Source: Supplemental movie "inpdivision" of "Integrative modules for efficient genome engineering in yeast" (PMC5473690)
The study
The authors build plasmids for inserting genes into marker loci of budding yeast (Saccharomyces cerevisiae). As a test of multi-colour imaging, they label several organelles in one strain and film living cells dividing by 3D time-lapse confocal microscopy.

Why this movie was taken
It films the Δinp2 strain (W303 background); a companion movie films wild type. Inp2 is a peroxisomal membrane protein that binds the motor Myo2. Three markers are listed for this strain: peroxisomes (mCherry with the SKL signal), nucleus (a nuclear localisation signal on the far-red protein tagRFP657) and vacuole (Vph1 tagged with GFP). The colours are not keyed in the frames; most likely red is peroxisomes, green is vacuole and blue is the far-red nuclear marker in false colour. Actin is not labelled in this strain. Single merged panel, 60x objective. No clock or scale bar is visible in the two frames seen, and the frame interval is not stated.

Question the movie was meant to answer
In cells lacking Inp2, which of the labelled organelles enter the bud during division, and when?

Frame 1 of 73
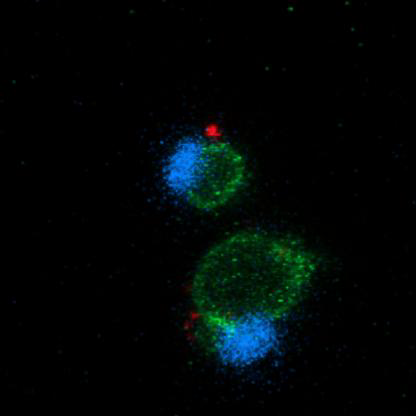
These budding yeast cells must share their organelles with each bud they grow. In work on wild type, the motor Myo2 walks along actin cables into the bud, carrying each cargo through its own adaptor: Vac17 with Vac8 for the vacuole, Inp2 for peroxisomes. The nucleus follows later, drawn to and through the neck by microtubules, with Myo2 helping orient the spindle and dynein pulling. Inp1 holds some peroxisomes at the mother cortex. This strain lacks Inp2, so the prediction is that vacuole and nucleus still enter the bud while peroxisomes largely stay behind.

Two cells, or cell bodies, are visible, each with one compact nucleus pressed against its vacuole, so neither shows a dividing nucleus. Taking the markers as most likely assigned, Vph1 outlines a single round vacuole in the smaller cell, and in the larger one a big vacuole with a smaller lobe beside the nucleus. That big vacuole tapers on one side, possibly toward a bud site, but no cell wall or bud is labelled, so this is a guess. Peroxisomes form one tight cluster beside the smaller cell's vacuole and a few faint dots outside the larger vacuole, probably near the cortex. Whether the two are mother and daughter cannot be told yet.

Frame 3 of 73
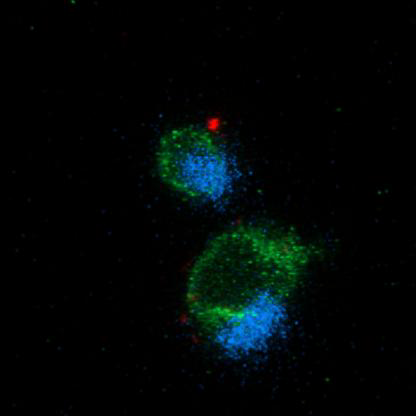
In the smaller cell the nucleus and vacuole swap sides while staying in contact: the nucleus passes across the Vph1-marked vacuole, overlapping it on the way, and ends on the side facing the larger cell. The peroxisome cluster hardly moves, as if held, perhaps by Inp1 at the cortex. The nucleus and vacuole may be turning together inside the cell, since in yeast Nvj1 and Vac8 join them at contact sites. The whole cell rolling about an axis near the peroxisomes would look the same.

In the larger cell, Vph1 membrane gathers at the tapered side of the vacuole, with a faint wisp beyond it. This modestly strengthens the idea that Myo2, through Vac17 and Vac8, is drawing vacuole toward a bud there, though no bud outline confirms it. The nucleus lies more elongated along the vacuole but remains single. Most detectable peroxisomes remain scattered on the opposite side; the very weak signal near the taper is too faint to call inheritance.

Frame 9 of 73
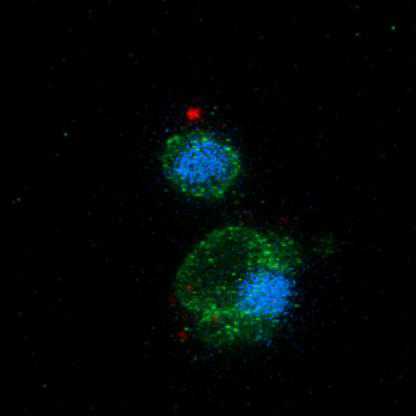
In the larger cell, the nucleus slides around the big vacuole toward its tapered side, still single, and ends more compact and rounded than it began. The shift is gradual and mostly in one direction, as expected if a bud lies there: in wild-type yeast, astral microtubules guided by Kar9 and Myo2 bring the nucleus to the neck before anaphase. Rotation of the whole cell is less likely, because the taper and most peroxisomes keep their places.

Vph1 now marks distinct side lobes on the vacuole, and the faint patch beyond the taper recurs. That patch could be vacuole fragments already in a small bud, carried by Myo2 with Vac17, but the bud is still inferred. Most peroxisomes stay on the far side; a few weak dots appear near the taper, none convincingly in the patch.

In the smaller cell, the nucleus moves toward the peroxisome cluster, then back over the vacuole. The move toward the larger cell noted earlier was therefore transient, not directed inheritance. The cluster stays intact at the cell's outer side but creeps sideways by about a quarter of the cell's width while the cell itself stays put. Any tether at the cortex therefore lets it slide, or the cell turns partly about its own axis.

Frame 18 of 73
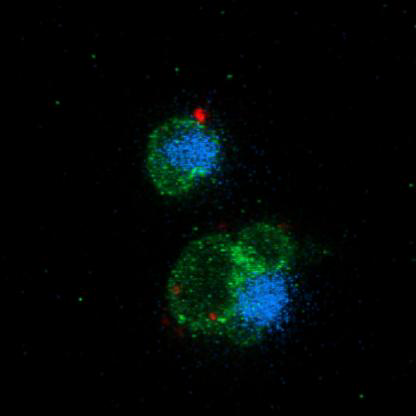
The larger cell is remodelling its vacuole while its nucleus waits. Beside the nucleus, Vph1 membrane resolves into a rounded compartment pressed against the main vacuole, with the strongest signal where their membranes meet. So the earlier "taper" was probably this lobe seen indistinctly, not membrane drawn out by Myo2. On the opposite side, lobes first become distinct, then one is lost as the main vacuole extends into its place; this suggests fusion, as yeast vacuoles continually divide and fuse, though lobes moving in depth could look similar.

The nucleus stays single and compact beside the new lobe, so its slide has stopped without anaphase. The faint Vph1 patch beyond persists but does not grow, leaving the bud inferred. Most peroxisomes keep to the far side; weak dots border the lobe, none clearly in the patch.

In the smaller cell, the nucleus goes almost to the peroxisome cluster and back across the vacuole, probably moved by microtubules. The cluster barely moves, which favours anchoring over whole-cell rolling.

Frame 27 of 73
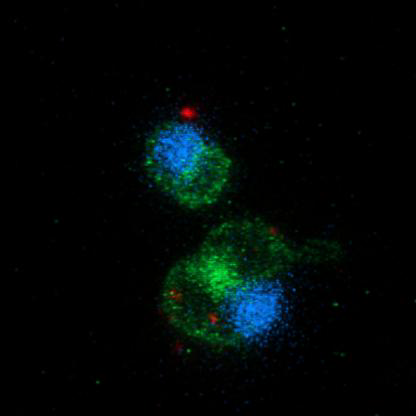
The larger cell now appears to be sending vacuole into a bud. The lobe beside the nucleus enlarges, and late in the interval, quite abruptly, a narrow Vph1-marked extension runs from it to where the faint patch lay; it is still there, longer and more diffuse, in the latest frame. This resembles the segregation structure known in wild type, where Myo2, through Vac17 and Vac8, pulls vacuole along actin cables into the bud. It strengthens the case for a bud and revives Myo2 pulling, which the last note had set aside with the taper. The strong Vph1 signal between compartments is probably overlapping membranes.

The nucleus stays round and single and does not follow, fitting the usual order of vacuole before nucleus. One peroxisome sits on the lobe near the extension's base, but none is clearly inside; the others remain on the far side.

In the smaller cell, the nucleus indents the vacuole into a crescent, then circles back beside the stationary peroxisome cluster.

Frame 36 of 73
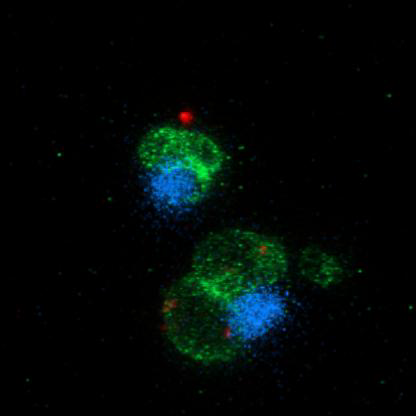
The larger cell has now delivered vacuole to its probable bud, apparently in more than one transfer. The Vph1-marked extension breaks early, leaving a separate patch that dims for a while; a strand bridges the gap again late in the interval, then disappears, leaving a larger, rounded compartment with a membrane outline. Repeated traffic along segregation structures, pulled by Myo2 through Vac17 and fusing in the bud, would explain this, although a thin link drifting out of focus could mimic the breaks. Vacuole inheritance thus appears to work without Inp2, as expected from its separate adaptor.

The nucleus briefly stretches along the lobe toward the bud, then rounds up, still single: perhaps a microtubule tug, not anaphase. The peroxisome on the bud-facing lobe stays on the mother's side, and none is visible in the bud.

In the smaller cell, the nucleus moves away from the peroxisome cluster and mostly stays away. Its vacuole becomes two-lobed, with strong Vph1 signal at the junction, suggesting fission or folding around the nucleus. The cell is also accumulating Vph1: its total signal rises by roughly a quarter here and is now more than double its starting level, while the larger cell's stays nearly level. New V-ATPase made by a small, growing cell would probably explain this.

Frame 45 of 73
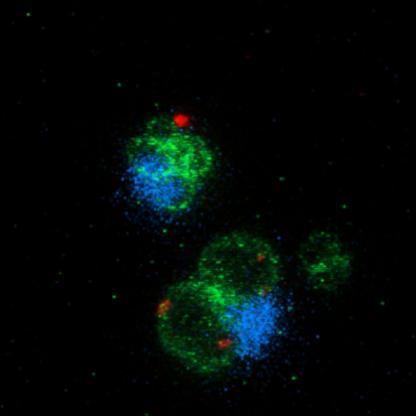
The probable bud is building its own vacuole. Its Vph1-marked compartment fluctuates, looking narrow and dim midway, then becomes a rounded outline that ends larger and lobed. No strand to the mother is visible in this interval, so fusion of vacuole pieces already delivered, plus new membrane from the bud's own Golgi and endosomes, could account for the growth; brief or out-of-focus transfers remain possible.

The nucleus is still on the mother's side beside the two large vacuole lobes. It stretches obliquely toward the bud and then draws back, again without dividing, so vacuole inheritance is well ahead of nuclear inheritance. The peroxisome on the bud-facing lobe jitters but does not cross, and the opposite cortical group holds its place. With none detectable in the bud, this fits loss of Inp2-Myo2 transport.

In the smaller cell, the vacuole keeps refolding around the nucleus and late on extends a small, faint lobe beside the peroxisome cluster. This could be vacuole remodelling or, more speculatively, entry into a new bud.

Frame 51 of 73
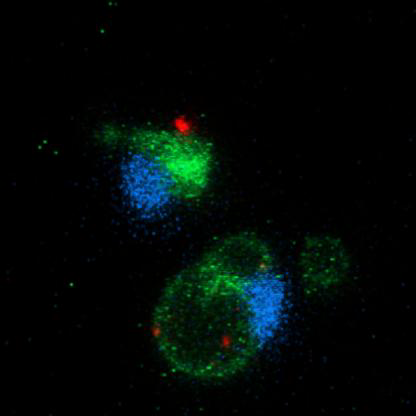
The smaller cell now appears to be starting its own vacuole inheritance. Its vacuole repeatedly tapers away from the nucleus and, by the end, reaches a faint Vph1-marked patch beyond the main body. This looks like an early segregation structure, probably pulled by Myo2 through Vac17 into a young bud, though no bud outline confirms it. The projection lies well to one side of the peroxisome cluster, and the cluster does not follow.

In the larger cell, the mother's two vacuole lobes redistribute: late and quite abruptly, the lower one expands while the bud-facing one shrinks. Membrane fusion or exchange between them could explain this, as could tilting in depth. The nucleus flattens against the growing lobe, perhaps squeezed toward the cortex, and shifts modestly budward, but stays single on the mother's side.

The bud's vacuole settles into a dim, rounded outline after the bud-facing lobe briefly seems to touch it. The peroxisome on that lobe ends beside the nucleus, with none detectable in the bud.

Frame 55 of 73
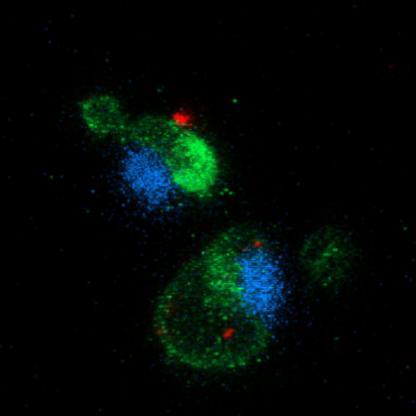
The smaller cell is now delivering vacuole to its own bud, which turns last interval's tentative reading into a strong case. The faint Vph1 patch first joins the mother vacuole through a broad, tapering bridge. It then gathers into a compact knob, and over the last two frames opens into a rounded, membrane-outlined compartment that enlarges while a faint bridge persists. This sequence fits Myo2 pulling vacuole in through Vac17, with the arriving pieces fusing in the bud. The mother's strongest Vph1 signal ends up away from the bud, so its vacuole is being reshaped too. The cell's total Vph1 signal rises by about a fifth over these few frames, against none in the larger cell, so vacuole membrane protein is probably being added as well as moved.

The peroxisome cluster stays beside the mother's vacuole as this happens, and none convincingly appears in the bud: a second case of the two organelles separating without Inp2. The nucleus elongates slightly against the vacuole but stays single and in the mother.

In the larger cell, the nucleus shifts modestly along the shrinking bud-facing lobe, accompanied by the adjacent peroxisome, but neither crosses. The bud's vacuole stays dim and separate, its outline becoming less distinct, perhaps by folding or tilting.

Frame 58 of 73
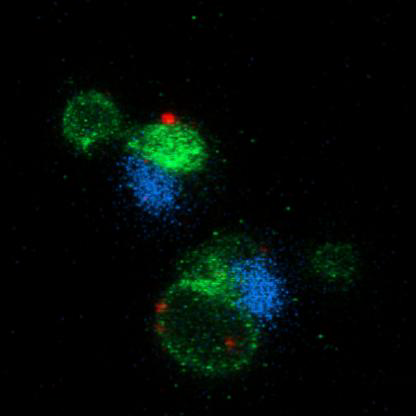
The smaller cell is completing a large vacuole transfer. The bud's Vph1-outlined compartment enlarges in every frame, roughly doubling its visible area, while the dim vacuole lobe leading to it narrows to a faint taper. The bud membrane is as dim as that lobe, so much of the lobe has probably been drawn through the neck by Myo2-Vac17 and fused there. The mother keeps a compact, Vph1-rich vacuole, which swings budward into the vacated space. Packing into a smaller vacuole may strengthen its signal, but the cell's total Vph1 signal also still rises by about a tenth while the larger cell's does not, so new protein probably contributes.

The peroxisome cluster shifts slightly budward above this vacuole but stays in the mother. Specks at the bud's rim are too faint to count as inheritance, so the contrast with the vacuole holds. The nucleus remains single, with one end tapering toward the neck, perhaps under microtubule tension.

In the larger cell, a Vph1-rich boundary again separates two mother lobes, so the earlier lobe redistribution was not complete fusion. Its nucleus and peroxisomes stay in the mother, and the bud's vacuole remains dim and separate.

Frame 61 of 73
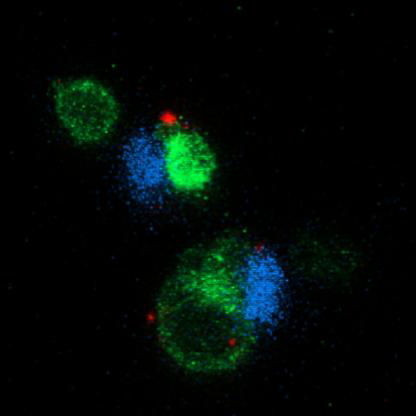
The smaller cell has probably finished this vacuole transfer and is now bringing its nucleus toward the neck. A dim Vph1-marked bridge still links mother and bud at first, then disappears, leaving a round, closed vacuole in the bud and a faint remnant lobe beside the mother's peroxisomes. Fission of the segregation structure would explain this; in wild type, breakdown of Vac17 later frees the inherited vacuole from Myo2 (PMC10887072). The mother's Vph1-rich vacuole then retreats, so its budward swing was temporary. The nucleus moves into the vacated space, still single and losing its tapered end, as expected if microtubules are positioning it before anaphase.

The peroxisome cluster stays in the mother throughout, and by the end a weaker companion spot separates from it on the side away from the bud. This may be a small peroxisome leaving the cluster or one newly in focus. Weak specks recur at the bud's outer rim, so a trace of inheritance cannot be excluded.

In the larger cell, the nucleus flattens along the bud-facing side without entering the bud. The bud's vacuole outline becomes fainter and more diffuse, from remodelling or movement in depth.

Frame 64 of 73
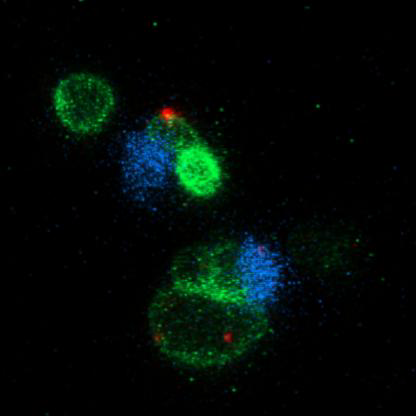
The smaller cell now holds separated vacuoles in mother and bud, while its nucleus waits undivided on the bud-facing side. The bud's vacuole flexes, briefly forming a corner, then rounds up with no bridge visible, supporting completed fission. In the mother, the Vph1-rich vacuole compacts and retreats further, and the dim lobe beneath the peroxisomes opens into a larger outlined compartment, so it was more than a shrinking remnant. Its dimness beside such a Vph1-rich neighbour suggests two unfused vacuoles, since Vph1 diffusing through one continuous membrane should even out. Regrowth by fusion, or rotation into focus, could explain its expansion. The peroxisome cluster stays above it, in the mother.

In the larger cell, the boundary between the mother's lobes sharpens again, and the nucleus shifts slightly along the bud-facing lobe, meeting the peroxisome there; neither crosses. The bud's vacuole regains a compact outline, then blurs again, so its earlier fading was probably movement in depth or reshaping, not loss.

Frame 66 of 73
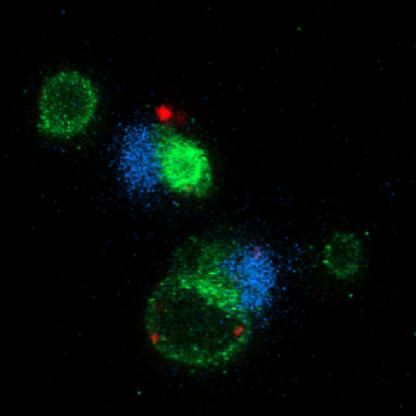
The larger cell may be starting to send its nucleus toward the bud. A faint patch of nuclear signal appears between the main nucleus and the bud's vacuole, about double the usual background there, then remains only as scattered traces. A thin nuclear extension into the neck, pulled by astral microtubules and dynein, would explain it, but the patch is too weak and brief to call anaphase. The bud's vacuole reappears as a small, round Vph1 outline, confirming that its blurring was not loss. The mother's peroxisomes shift slightly, and none crosses.

In the smaller cell, the mother's vacuoles rearrange beside a single nucleus. The dim lobe beneath the peroxisomes shrinks, the Vph1-rich vacuole spreads toward the nucleus, and dim membrane appears on its far side. The two may be sliding over each other, so the lobe's opening was probably not lasting growth. The peroxisome cluster stays in place as vacuole membrane withdraws, favouring cortical anchoring over attachment to the vacuole. A second, weaker peroxisome becomes visible across the mother from the cluster, at the edge of the Vph1-rich vacuole away from the bud, so the cluster is not the mother's only one. The bud's vacuole stretches, then partly rounds up farther from the mother; specks at its outer rim remain ambiguous.

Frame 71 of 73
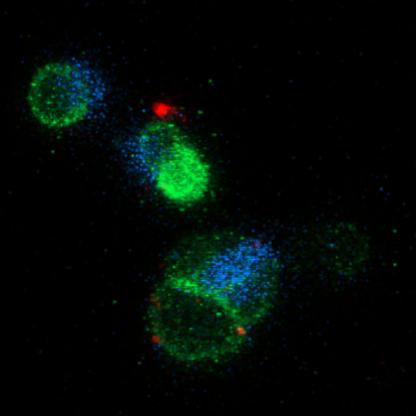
The smaller cell divides its nucleus into the bud, completing the expected order of vacuole first, nucleus second. A thin trail of nuclear marker first reaches from the mother's nucleus toward the bud; it then gathers into a separate mass beside the bud's vacuole and finally moves around that vacuole. The mother's nuclear signal falls by more than half as the bud's rises to about half the total, supporting anaphase: the elongating spindle, with dynein pulling on astral microtubules, probably drew half the nucleus through the neck. The peroxisome cluster keeps to the mother, with a weaker spot beside it, and a second weak peroxisome recurs across the cell, also on the mother's side. None is convincingly seen in the bud, so losing Inp2 spares both vacuole and nuclear inheritance. The mother's dim vacuole lobe opens again beside the Vph1-rich one.

The larger cell's nucleus stays single and, by the end, stretches back across the upper vacuole lobe, away from its bud. The faint nuclear patch in its neck has not led to division; it may have been a brief excursion. Its bud's vacuole becomes fainter and more diffuse, probably through movement in depth, and its peroxisomes stay in the mother.

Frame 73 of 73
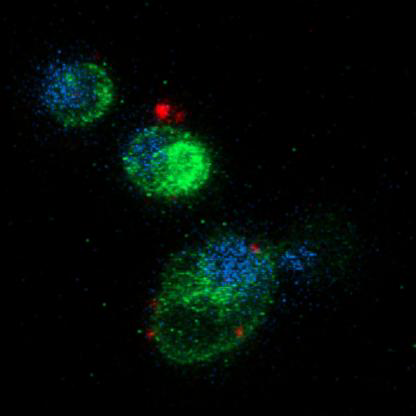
The larger cell now sends nuclear material into its neck, the most convincing sign yet that its nuclear inheritance is under way. A distinct nuclear mass appears between the main nucleus and the bud's faint vacuole, persists, and ends slightly farther budward, holding roughly an eighth of the cell's nuclear signal while the main nucleus dims and rounds up over the upper vacuole lobe. This probably marks early anaphase, though a pre-anaphase excursion through the neck is possible. A peroxisome sits beside the main nucleus near the neck but does not follow.

In the smaller cell, the bud's nucleus crosses its vacuole to the side farthest from the mother, as dynein pulling on astral microtubules could achieve. The mother's vacuoles round up together around its nucleus, still unequal in Vph1.

The peroxisome cluster and its companion are clearly resolved as two spots, both in the mother. Without Inp2, both cells deliver vacuole budward first and nuclear material later, though the larger cell's has so far reached only the neck. No peroxisome inheritance is convincing; faint specks leave traces possible.

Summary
Budding yeast deliver organelles to the bud through separate routes. In wild type, Myo2 carries vacuole through Vac17 and peroxisomes through Inp2, while microtubules draw the nucleus through the neck; peroxisomes enter as the bud emerges, vacuole 10-20 minutes later and the nucleus at about 40 minutes (PMC8627559). Times here are frame numbers, because the interval is unknown and the marker assignment is only likely.

The larger cell extends a Vph1-marked projection toward its probable bud by frame 25. A separate vacuole compartment forms there by frame 36 and is rounded at 51. Its nucleus makes tentative budward moves, including a faint patch in the neck at 65, but stays single until 72-73, when a distinct nuclear mass appears at the neck.

The smaller cell starts later and moves faster. A vacuole patch appears budward at 48, opens into a bud compartment by 54-55, enlarges by 58 and separates by 60-61. Nuclear marker crosses from 68, and by 71 about half of it is in the bud.

Throughout, the detectable peroxisomes keep to the mothers: scattered in the larger cell, and in the smaller one a bright cluster with a weaker companion from 61 and a second weak spot across the cell from 66. Inp1 anchoring probably contributes.

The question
The movie answers this partly. Vacuole enters both buds first (frames 25-36 and 48-58). The nucleus follows in the smaller cell by 71; in the larger cell nuclear material reaches the neck by 73, but division is not complete. No convincing peroxisome enters either bud. In the companion wild-type movie, bright peroxisomes reach the bud at about the same time as vacuole (frames 22-24 of 44) and stay there, well before the nucleus (about 41). So the mutant loses an early step and keeps the two later ones, which fits Inp2 being needed for peroxisome transport but not for the other two.

The limits are two mutant cells and one wild-type cell, no bud outline and no time scale. A faint, blurred spot recurs at the smaller bud's outer rim around frames 60-67, far weaker than the mother's cluster or the wild-type bud peroxisomes, so trace inheritance remains possible. The nuclear marker is also not DNA, so chromosome segregation is inferred.

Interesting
1. The smaller cell's total Vph1 signal rises about fourfold by frame 60 and then levels off, while the larger cell's rises by only about a quarter and the smaller cell's nuclear marker changes little. A young cell building V-ATPase before and during its vacuole transfer could explain this. The new protein seems unevenly placed: the mother keeps a Vph1-rich vacuole beside a dim one, and the bud's is also dim (frame 64). Confidence is high for the rise, low for its cause. Following newborn cells with a second membrane dye, a pH sensor and photobleaching recovery would test this.

2. The delay from vacuole to nuclear entry is about 47 frames in the larger cell but about 20 in the smaller. The wild-type cell takes about 19, if the interval is the same, so the larger cell looks slow rather than the mutant as a whole. Cell age, spindle misorientation or light stress could explain it. The difference is clear, but so few cells prove nothing general. Filming many cells with spindle and bud-neck markers at several light doses would test this.

3. The smaller cell's peroxisome cluster keeps to the mother's outer side as vacuole and nucleus move, yet it creeps along that side early (frames 3-9) and shows a companion spot from 61. This could be an anchored cluster loosening, peroxisome fission, or one peroxisome coming into focus. Confidence is moderate for anchoring and low for fission. Deleting INP1, or DNM1 and VPS1, with higher-resolution imaging would separate these.

